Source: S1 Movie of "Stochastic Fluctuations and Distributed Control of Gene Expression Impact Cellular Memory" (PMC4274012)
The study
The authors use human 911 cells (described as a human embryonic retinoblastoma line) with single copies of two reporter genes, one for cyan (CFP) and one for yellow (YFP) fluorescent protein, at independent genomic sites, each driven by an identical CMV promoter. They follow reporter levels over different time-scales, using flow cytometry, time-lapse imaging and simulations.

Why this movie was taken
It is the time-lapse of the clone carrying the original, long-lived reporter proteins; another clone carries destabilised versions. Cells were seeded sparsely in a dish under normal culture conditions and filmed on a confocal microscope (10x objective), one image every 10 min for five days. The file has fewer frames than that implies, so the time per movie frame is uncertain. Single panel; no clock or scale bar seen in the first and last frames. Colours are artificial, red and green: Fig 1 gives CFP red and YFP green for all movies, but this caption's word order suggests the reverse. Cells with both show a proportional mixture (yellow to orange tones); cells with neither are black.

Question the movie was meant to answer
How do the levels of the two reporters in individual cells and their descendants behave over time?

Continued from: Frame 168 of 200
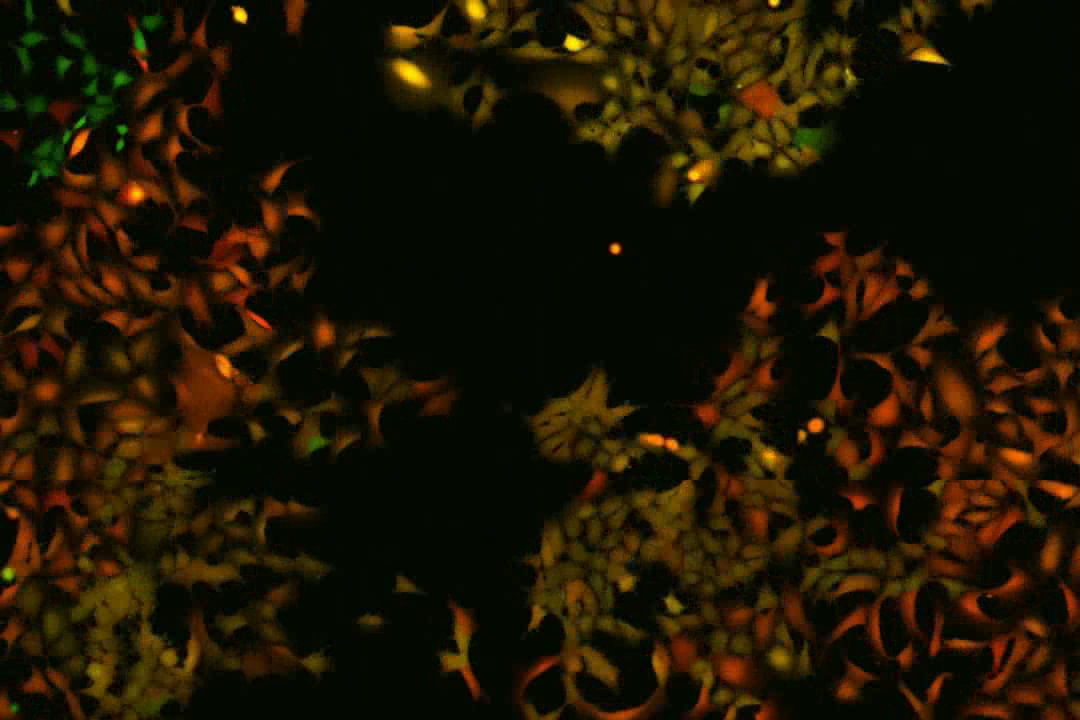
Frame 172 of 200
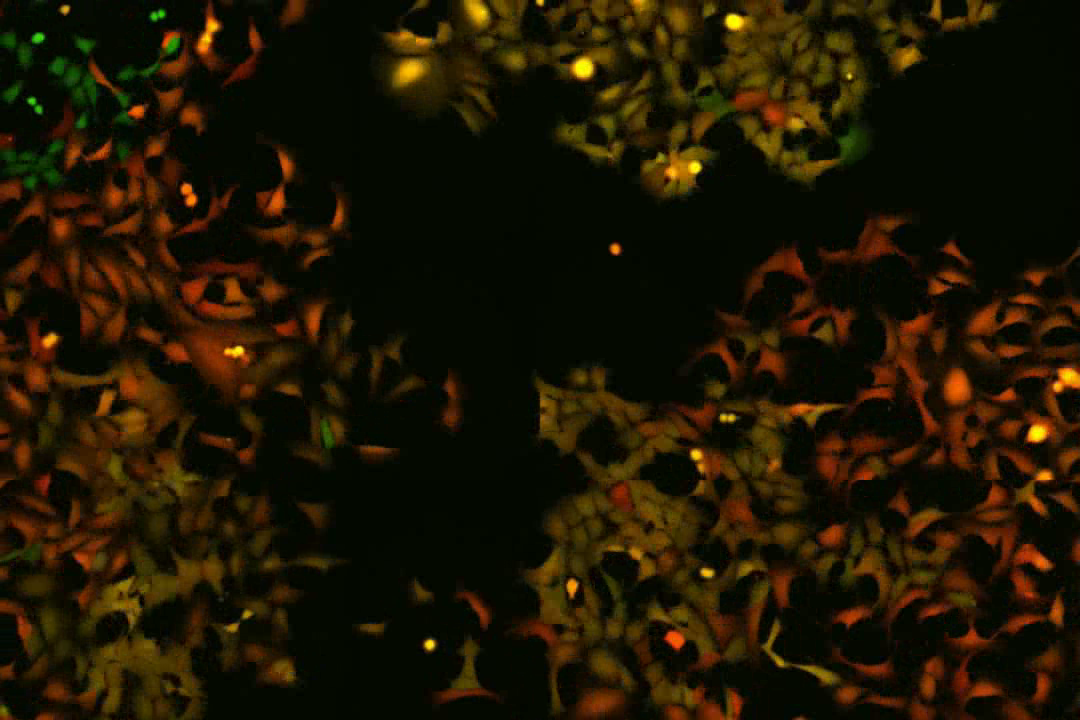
The single-reporter lineage now appears to be dividing and passing on its one-reporter state. Two close pairs of small, bright, round cells stand among its spread cells, probably newly separated daughters, and neither pair shows the second reporter. Compaction alone would not readily produce such matched pairs, so the group is probably growing by division as well as by any arrivals.

Mitoses are scattered across the other clones too. In the lower-right skewed population, successive bright doublets flatten within about a frame, leaving cells with the same skew, while pairs in the even-mixture sheet keep its mixture. That sheet's detached fan of cells has rejoined it, without convergence on its skewed neighbours.

In the top clone, the two oppositely skewed daughters can be told apart again within their patch. The shifted centre-left cell stretches back into a spindle, still biased. The giant cell remains spread; the bright doublet over it is probably a neighbour dividing or dying.

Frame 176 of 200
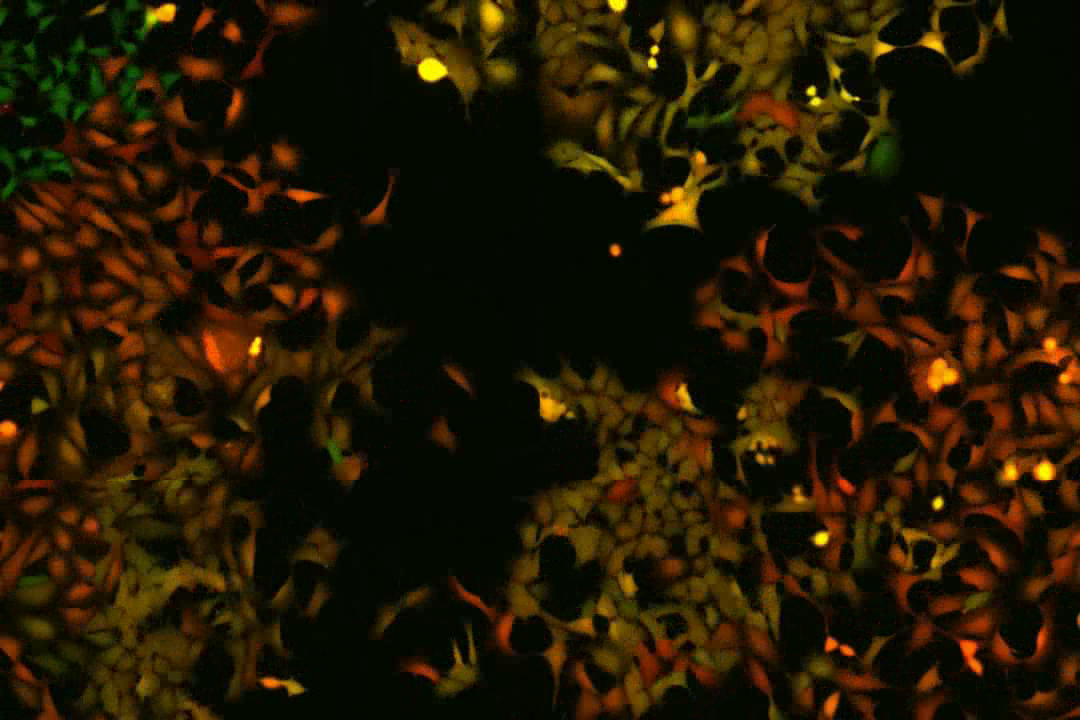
The skewed lower-right clone may be producing an abnormal division. One unusually large cell, first a smooth oval, stretched, then rounded and brightened into a single sphere, and is now a cluster of about three bright lobes. The order fits mitotic rounding followed by a multipolar split, which polyploid cells elsewhere are prone to, but apoptotic blebbing or overlapping cells could look the same. The lobes look more even in mixture, probably because the signal saturates.

The single-reporter pairs have flattened into a denser group of spread cells, still without the second reporter, which supports division rather than death. By contrast, the bright doublet over the giant cell has persisted while other doublets vanished within a frame or so, so dying or poorly attached cells now seem more likely than a dividing neighbour.

In the top clone, cells pull apart into strands around widening gaps, yet its oppositely biased cells stay distinct. The shifted centre-left cell also keeps its bias as it changes shape.

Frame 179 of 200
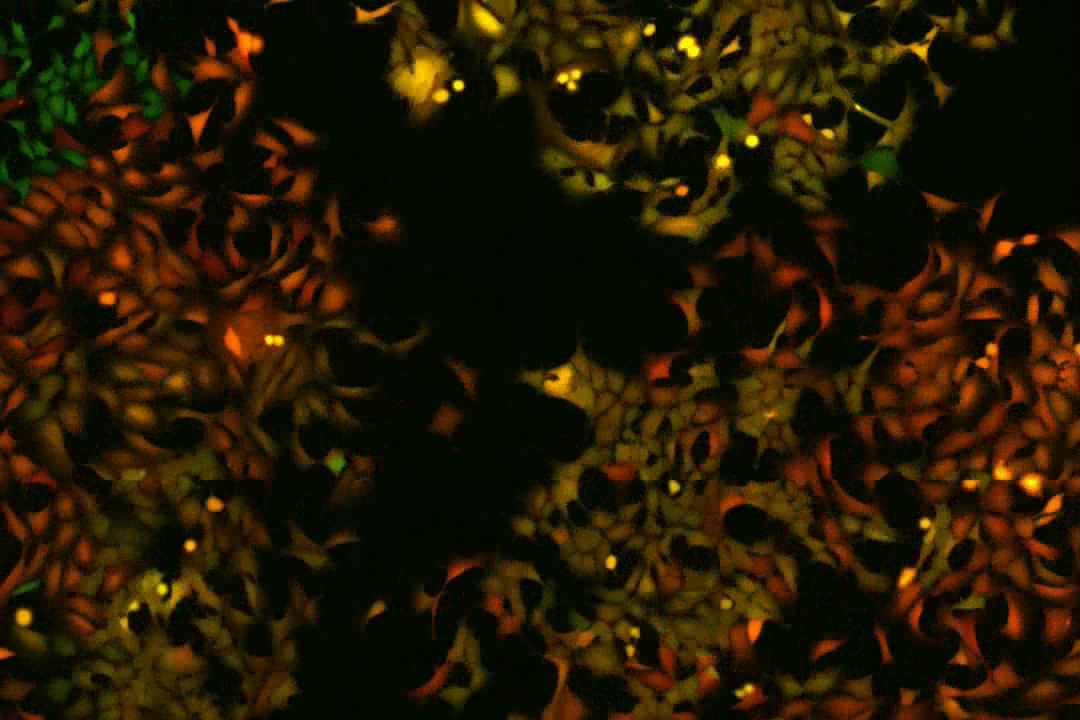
The lobed body in the lower-right skewed clone resolved as living cells: its bright lobes were gone by the next frame, replaced by flat cells with the same skew. That argues against apoptotic blebbing and favours mitosis, whether multipolar or of several overlapping cells, since I cannot assign the daughters.

A large rounded body at the outer edge of the top clone behaved differently. It had been a domed mass, stayed bright and round for several frames, then spread into a broad, ragged patch beside two small round cells. The patch is broader than the flat cells around it and streaked by darker lines, so a clump of cells spreading out is likelier than one cell flattening after a failed division.

Many small bright cells and pairs have now appeared through the even-mixture sheets, probably a cluster of mitoses, without a shift in balance. In the top clone the two oppositely skewed cells have moved apart, confirming a pair, and the cells biased the other way persist. The shifted centre-left cell stretched and recompacted unchanged in balance. The doublet over the giant cell still has not flattened.

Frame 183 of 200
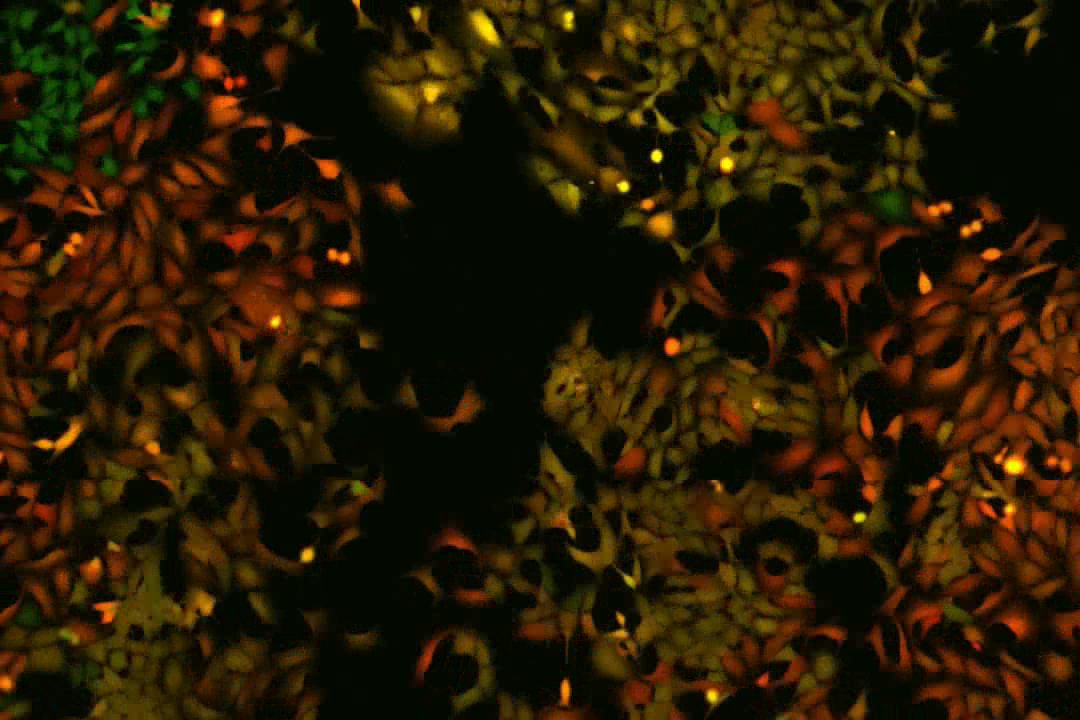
The clones are still dividing without their reporter balances converging. In the left-edge skewed clone, a bright cell at the inner margin was replaced by a matched pair in one frame, most likely new daughters with the same skew. Similar pairs have just appeared where the lower-right population approaches the top clone.

The large patch at the top clone's outer edge has resolved into many outlined cells, confirming that a clump spread out there. The doublet over the giant cell shrank to one spot without visible flat daughters, favouring dying or poorly attached cells.

In the lower-right population, crescent-shaped cells border round gaps that open and close. Contractile tension probably shapes them, though non-fluorescent cells could occupy some.

The single-reporter group and both kinds of departed cell in the top clone persist. The shifted centre-left cell is now small and harder to judge; its bias looks weaker, but brightness or overlap could explain that.

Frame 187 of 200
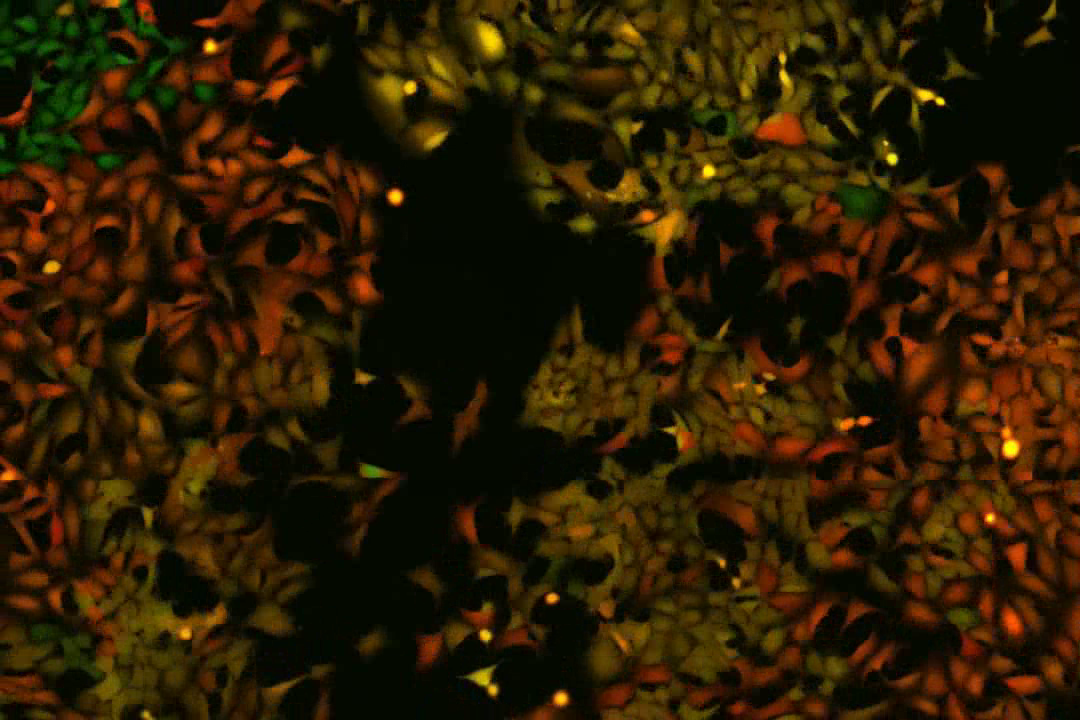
Dividing cells at the boundary between the lower-right skewed population and the top clone have now passed on their reporter balance. The bright matched pairs there elongated within a frame and then flattened into spread cells with the same skew, confirming they were daughters. The two clones now press together along much of that border without converging. By contrast, one even-mixture cell in the top clone has stayed round and bright throughout, so it may be arrested in mitosis, dying or poorly attached.

The shifted centre-left cell is clearly biased again as it brightens, so my impression of a weakening bias probably reflected its shape or an overlap. The top clone's two oppositely skewed cells have drawn into one compact patch, as they have before; this is probably contact or overlap, not fusion.

A few single-reporter cells now sit deeper among skewed cells, still without visible second reporter. The spot over the giant cell has vanished, leaving no recognisable daughters, which favours death or detachment.

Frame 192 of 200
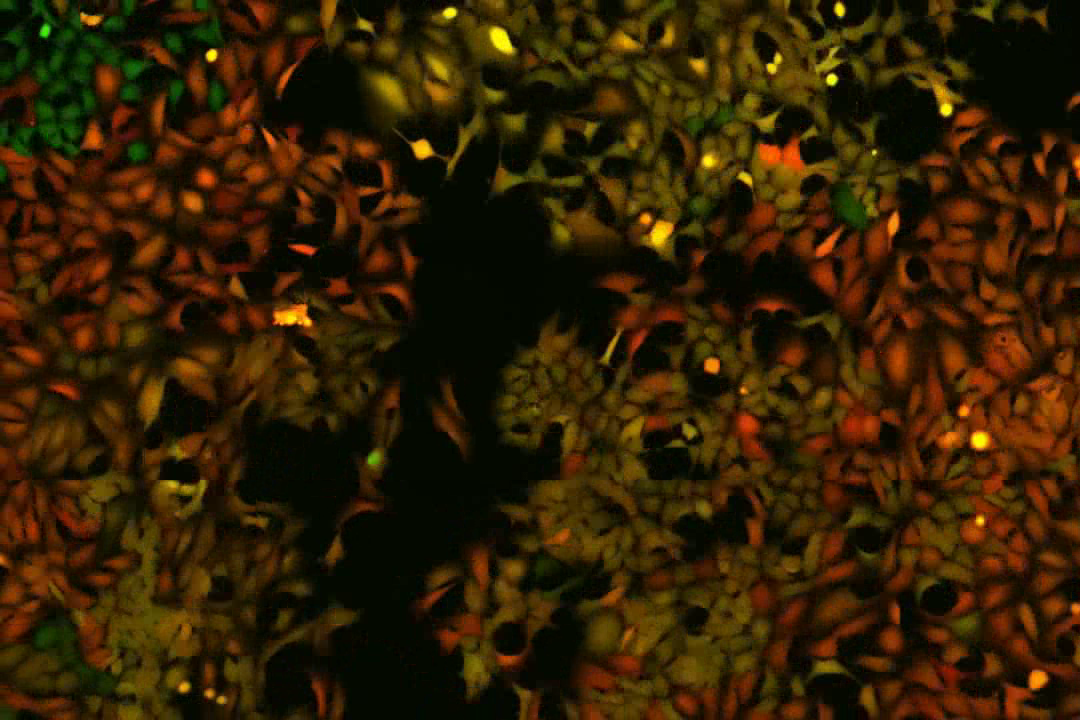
A very large, spread cell in the left-edge skewed clone, probably the giant cell I have been following, has abruptly contracted after staying flat for most of this interval. It became a bright, ragged body within one frame and is still contracted in the next. It could be starting another division, but mitotic cells usually form smooth spheres, so retraction or early death is also plausible. Its more even mixture probably reflects signal saturation.

The top clone's two oppositely skewed cells have separated again as adjacent angular cells with unchanged bias, supporting contact rather than fusion. An even-mixture doublet appeared beside the margin cell and was gone a frame later, probably a division.

Single-reporter cells also formed brief bright pairs, still without visible second reporter. The shifted centre-left cell keeps its bias. In contrast, a large round body in the lower-right skewed population stayed bright throughout, suggesting arrest, death or poor attachment rather than ordinary mitosis.

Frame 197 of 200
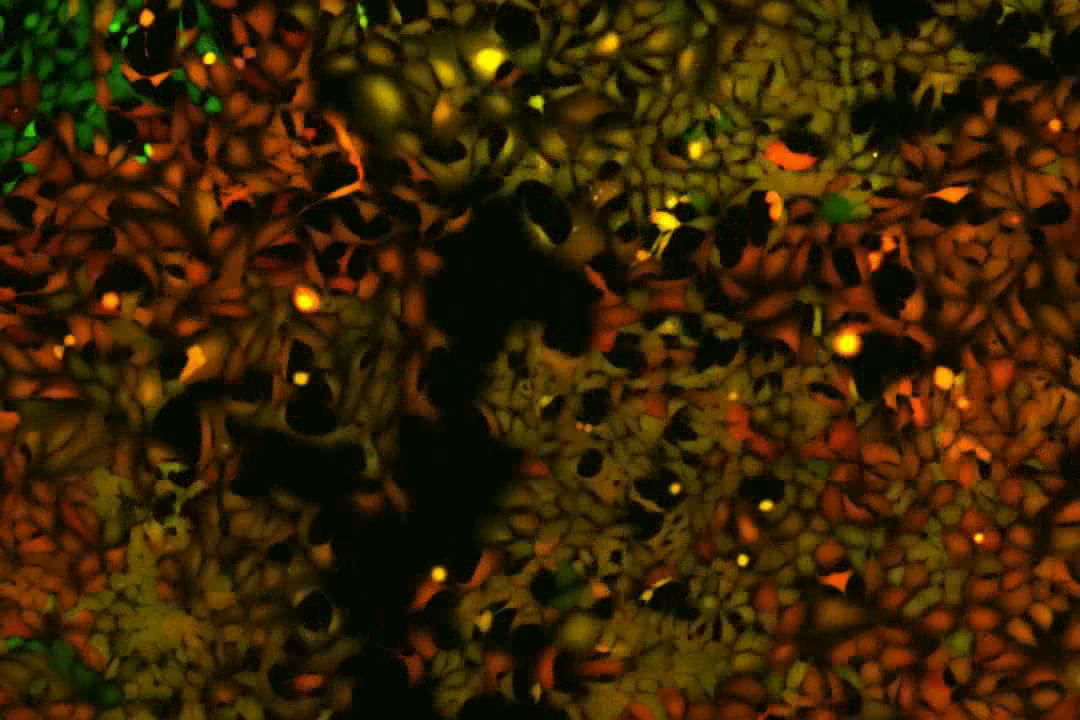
Unusually large cells in both skewed clones are now rounding up, probably attempting mitosis. The contracted giant cell in the left-edge clone has smoothed from a ragged body into a bright sphere and stayed round for several frames. That makes division likelier than simple retraction, though slow mitosis, arrest and death remain possible. In the lower-right population, a large cell stayed flat until the last frame, when a bright sphere appeared close to its place beside a newly opened gap. The even mixture in both bodies is probably saturation.

The large round body I suspected was dying there gave way to broad, flat, skewed cells, so prolonged mitosis or temporary rounding now seems likelier. Ordinary divisions are faster: two spindle cells beside the top clone became bright doublets, then flattened within about a frame, still skewed.

The shifted centre-left cell faded and is no longer recognisable, so its fate is unknown. The top clone's biased cells persist, and the single-reporter group still lacks the second reporter.

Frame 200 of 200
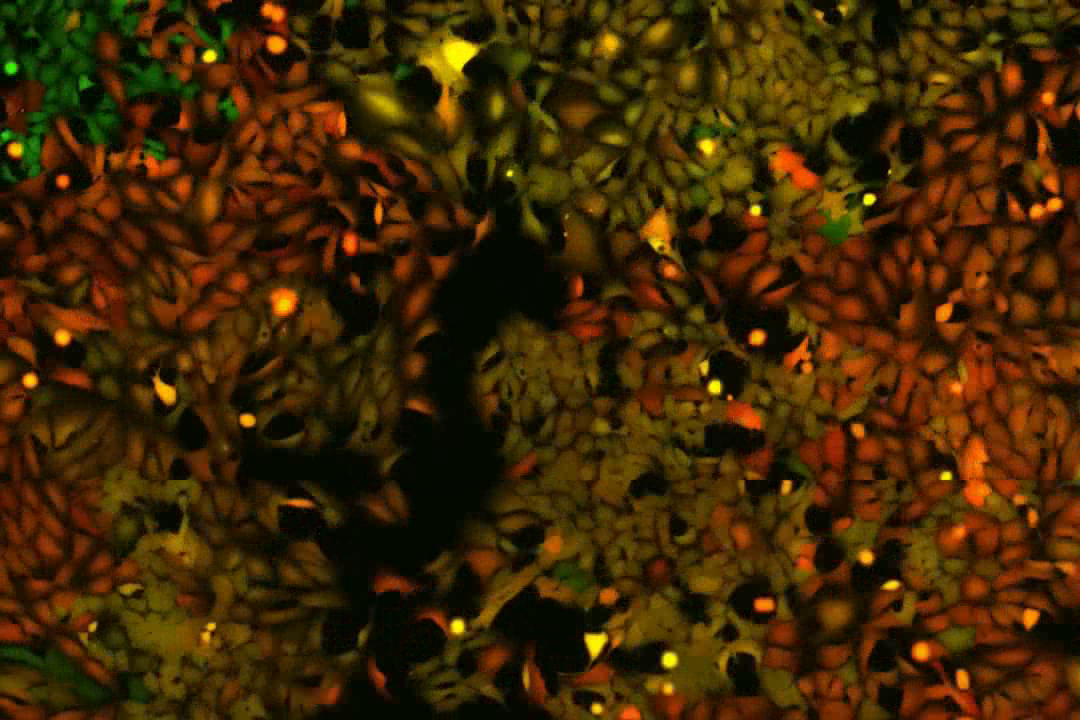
The large rounded cell in the lower-right skewed population has now completed what looks like a division: its sphere became lobed, then gave way within two frames to several broad, skewed cells while the sheet closed the neighbouring gap. The count of daughters is unclear. The giant cell of the left-edge clone remains round and has become ragged, so mitotic arrest or early death is likelier than before.

The culture ends nearly confluent, as a mosaic of clones that still differ in reporter balance. Bright round single-reporter cells still lack the second reporter, and both kinds of departed cell persist in the top clone. Earlier I leaned too heavily on protein longevity: a dozen or so founders plus arrivals have become a crowded sheet, so founder protein should be heavily diluted. Descendants must keep synthesising the reporters at similar relative rates, probably through heritable, locus-specific chromatin states. Long-lived protein smooths out faster fluctuations, which this clone cannot reveal.

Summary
These 911 cells carry two identically driven reporters at separate sites, so shared machinery should move CFP and YFP together, while locus-specific changes shift their ratio. Long-lived protein passes to daughters and smooths rapid fluctuations. Sustained clonal ratios also require continued synthesis at similar relative rates.

If the file spans five days evenly, each frame is about 36 minutes; the area covered by fluorescent cells then doubled about every 15 hours (roughly 25 frames). About a dozen founders with different balances (frame 1) attached and divided by frame 41, rounding briefly and then respreading as daughters. Clones merged and interleaved between frames 91 and 141 without converging. A single-reporter cell was at the left edge by frame 18, left and returned, and its group expanded without visible second reporter through frame 200. Rare cells departed from the surrounding clone's balance: one beside the centre-left clone, shifting gradually over about frames 94–112, and cells biased in both directions inside the top clone, one of them drifting further between about frames 135 and 168. The dish ended nearly confluent, a mosaic of distinct balances.

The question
The movie answers partly. Most descendants visibly keep their lineage's reporter ratio through several divisions and despite contact with differently biased neighbours (frames 1, 41, 116, 168, 200). This memory is strong but imperfect. Ratios change slowly: the lower-left lineage lost about a quarter of its starting ratio by about frame 40 and was back by frame 90, and the departing cells shifted over tens of frames rather than abruptly. In the top clone's margin cell, total signal from the favoured reporter about doubled while the other rose by roughly 40%, as expected if the two loci are expressed unequally in one cell. Each locus therefore probably has its own slowly changing, heritable state. Crowding obscures ancestry, so migration remains possible for some departed cells. Absolute levels are poorly answered because rounding, thickness and saturation alter brightness. Long-lived protein hides fast fluctuations; in the companion movie of the destabilised-reporter clone, brightness differs sharply between neighbours and uniform clonal patches are hard to find.

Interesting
1. The single-reporter lineage may have silenced or lost one reporter gene. Absence is well supported whenever it was in view from frame 18 to 200; the mechanism is unknown. Transgene silencing elsewhere typically involves DNA methylation and histone deacetylation, and it affects CMV-driven genes (PMC1175082). Genomic PCR would test for loss, and histone deacetylase or DNA methylation inhibitors would test for reversible silencing.

2. Giant cells may be polyploid after failed division. In the left-edge clone one rounded for about three frames and respread undivided near frame 150, then contracted again from about frame 191 and stayed contracted to the end. Another large cell, in the lower-right clone, seemed to divide (frames 197–200). Other cells also stayed round for very long: one in the lower-right clone for at least 15 frames before flattening, one in the top clone from about frame 180 to the end. Confidence is moderate for failed division, low for ploidy. DNA and centrosome labels with faster imaging would test this.

3. Crescent-shaped cells border round gaps (frames 168, 183). The gaps could be openings pulled by contractile tension, or could hold cells expressing neither reporter, meaning double silencing. Confidence is low. Transmitted light or a nuclear dye would reveal hidden cells; myosin inhibition would test tension.

